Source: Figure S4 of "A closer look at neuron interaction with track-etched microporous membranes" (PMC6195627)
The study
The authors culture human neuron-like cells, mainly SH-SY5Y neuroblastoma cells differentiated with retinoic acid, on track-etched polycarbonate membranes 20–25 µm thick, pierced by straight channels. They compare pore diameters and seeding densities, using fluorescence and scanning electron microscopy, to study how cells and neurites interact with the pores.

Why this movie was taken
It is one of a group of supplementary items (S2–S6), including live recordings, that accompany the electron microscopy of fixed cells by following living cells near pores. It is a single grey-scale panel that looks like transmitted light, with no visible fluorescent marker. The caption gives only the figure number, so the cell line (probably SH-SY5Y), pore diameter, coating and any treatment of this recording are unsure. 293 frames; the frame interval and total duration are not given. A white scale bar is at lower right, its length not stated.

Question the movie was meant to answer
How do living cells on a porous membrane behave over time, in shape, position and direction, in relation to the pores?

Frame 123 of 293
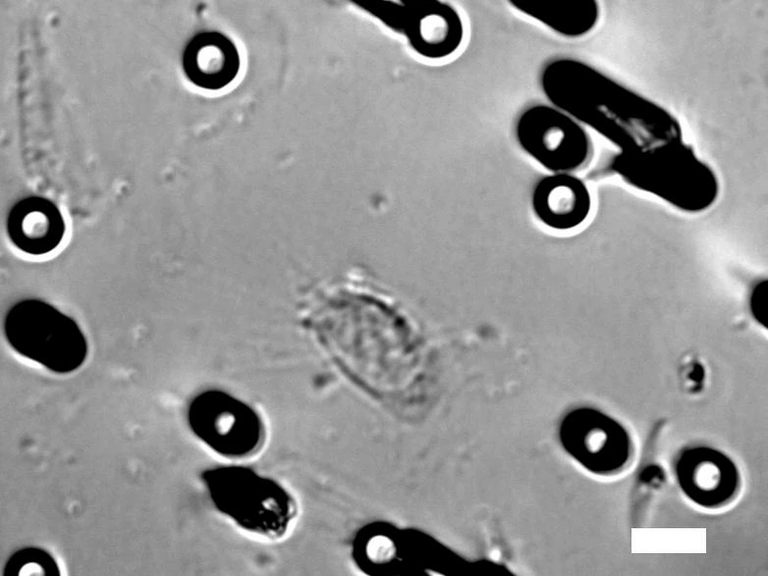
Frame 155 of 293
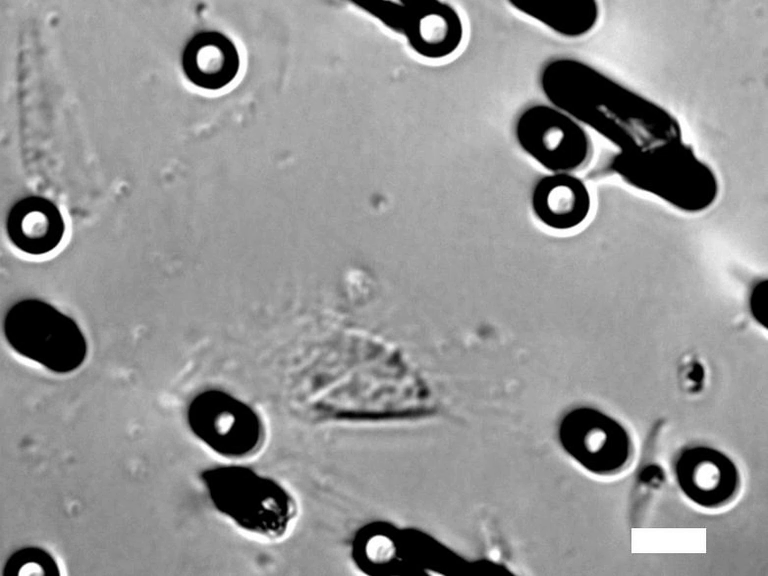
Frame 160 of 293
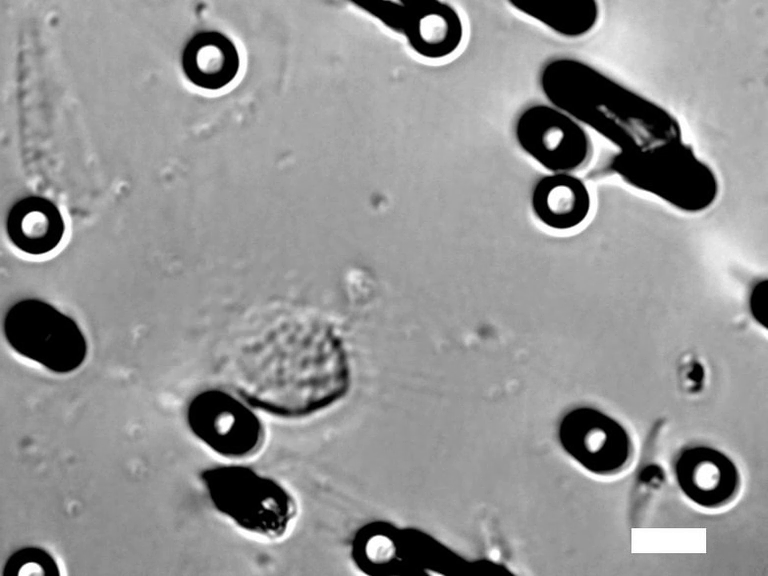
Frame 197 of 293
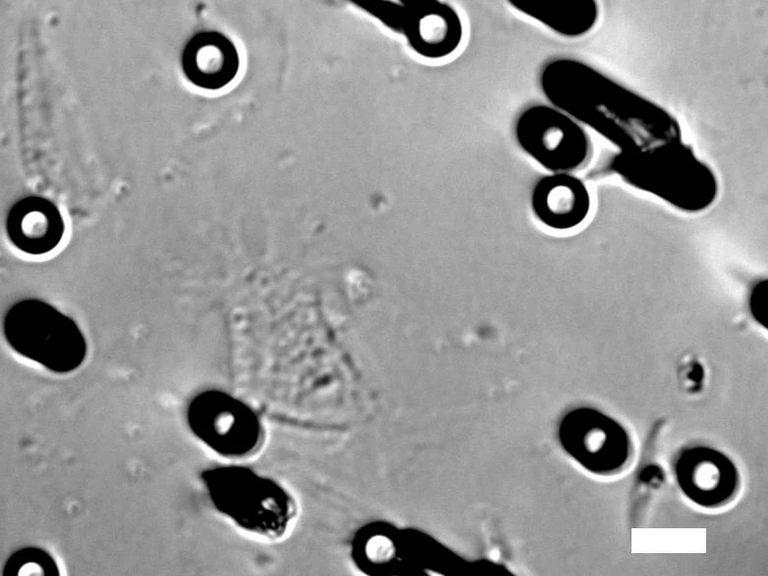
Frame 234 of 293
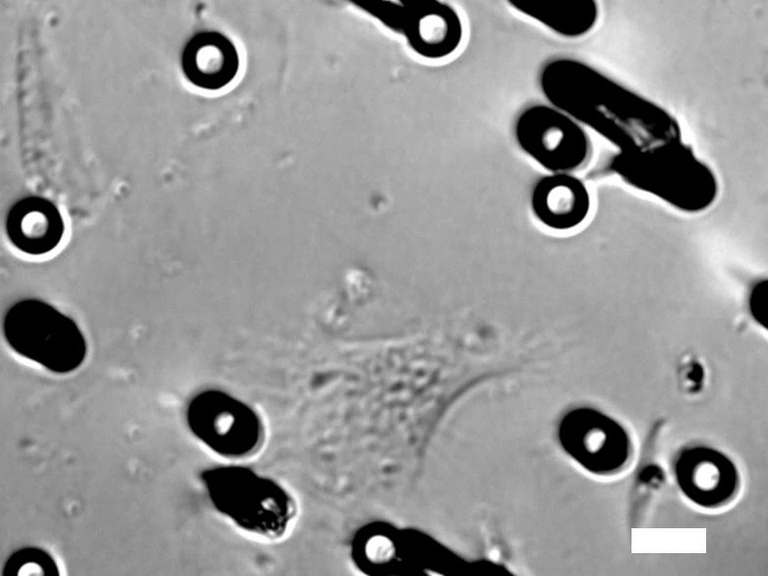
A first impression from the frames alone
The pore rim serves as a temporary foothold and possible pivot. One end reaches the rim by 158-159, and the cell stays against that flank while it flattens, swings to the irregular opening (by 168) and then withdraws. At 197 straight edges converge on the rim, and by 199 they are free. A curved rim may concentrate adhesion or resist pulling, as edges do in other systems. That the rim bears load is inference, because the halo hides the contact. This differs from simple avoidance or entry.

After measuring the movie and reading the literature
Cell holds a pore edge, then lets go
One crawling neuron-like cell once stayed at the edge of a hole for about 42 frames, its contact shifting around the edge, and then let go within one frame, but it also stayed as long on flat membrane, so nothing shows that the edge itself holds cells.

First, what cannot be shown. There is no adhesion or force marker, so whether the rim bears load is untested. Of the tests that could be run, the flat-membrane comparison shows no rim preference, and two whole-cell measures do not support a recoil at release.

What is seen is one event: 1 cell, 1 sustained contact with 1 oval pore. The cell disturbs the pore's bright halo in every frame from 156 to 197, 42 frames, with a peak of 132 grey levels against at most 9.4 in cell-free frames. At 198 the disturbance is gone. Three other close approaches hardly change the halo, so they are not counted as contacts.

During the stay the contact moves. The strongest junction slides down the rim by about 30 degrees while the cell spreads, and the lower junction climbs back up before release. The cell therefore does not turn about a fixed point, and the pivot reading fails.

At 195-197 two nearly straight edges meet at the rim by eye. From 197 to 198 the dark spot beside it moves 28 px, against about 6-19 px in the steps just before. This fits an attachment giving way, but active retraction could look the same. Whole-cell retraction was ordinary (17 px, median 21), and solidity fell instead of rising.

Flat membrane is the best available control. A drawn-out tip there is lost at 44, with solidity rising. Of 80 occupancy-matched flat patches, 4 are covered for at least 41 frames; two of these are distant, separate visits and two are the rim visit itself. A long stay near this rim is thus not exceptional in this movie.

Of 3 other movies, S6 has 1 comparable hold: texture beside the rim persists to 98 and drops at 99, with the stretched tether seen by eye. S3 shows contact only, and S5 little.

The source reports this movie as turning away after contact. Fig. 6 shows neurites skirting pores and Fig. 5 processes at rims. The S2 stills could not be opened. The nearest other paper opened, PMC7700521, has cells anchoring to burrs around titanium holes.

I judge it an ordinary attachment that happened to lie at a rim (about 0.65). What is left as new is the timing, sliding and sudden end of one hold. Many rim and flat contacts imaged with paxillin and actin would decide whether the rim matters.

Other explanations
(1) Rim specifically strengthens adhesion: about 0.10. For: one 42-frame contact and 1 S6 tether. Against: two separate flat visits as long, no marker. (2) Rim is only a boundary where spreading stops, without load, and the cell retracts actively: about 0.20. For: contact slides, halo hides the contact, solidity fell and retraction was ordinary. Against: 28 px jump and edges converging by eye. (3) Halo optics mimic contact: about 0.05. For: halo hides the exact contact point. Against: signal up to 132 against 9.4 clean, ends in one frame, and cell edges are visible outside the halo. In S6 the anchor could be inside the pore mouth or on nearby debris.

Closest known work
Nearest opened: PMC6195627 (source; passages and Figs 5, 6): same contact reported as approach, turn and retreat; left as new is only the timing of one hold (42 frames), its sliding and its one-frame end. PMC7700521 (passages opened): preosteoblasts adhere by pseudopodia to burr edges of 25 um holes in titanium, discussed as anchoring; same idea of hole edge as anchor, different cell, material and scale, not live. PMC7017285 (passages opened): review, FAK concentrated at borders of adhesive patterns; chemical border, no pore. PMC10499897 (passages opened): obstacle evasion by curvature sensing in immune-like cells; avoidance, not holding. PMC3585413 (not opened, abstract only): strong traction may exist at pattern corners. PMC10881163 (not opened, abstract only): fibroblasts retract trailing edges abruptly.

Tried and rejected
First mask leaked and was replaced; the replacement still leaks in frame 1 and frame 293 and is noisy. Fixed pivot: rejected, junction slides. Rim preference by dwell: not shown, 2 distant flat visits as long. Exceptional retraction at release: not found. Rounding by solidity: went the wrong way at the rim, present at the flat release. Three earlier and later close approaches, first counted as short rim visits, are not clear contacts by the halo test. Single halo blips at 80, 153, 226, 229. S6 mid-gap texture dips to about 7 at 84-88, so the tether is not measured as continuous there, though near-rim texture persists. First run of the final measurements printed nothing and was repeated in parts. Drift, repeated frames: rejected as causes.

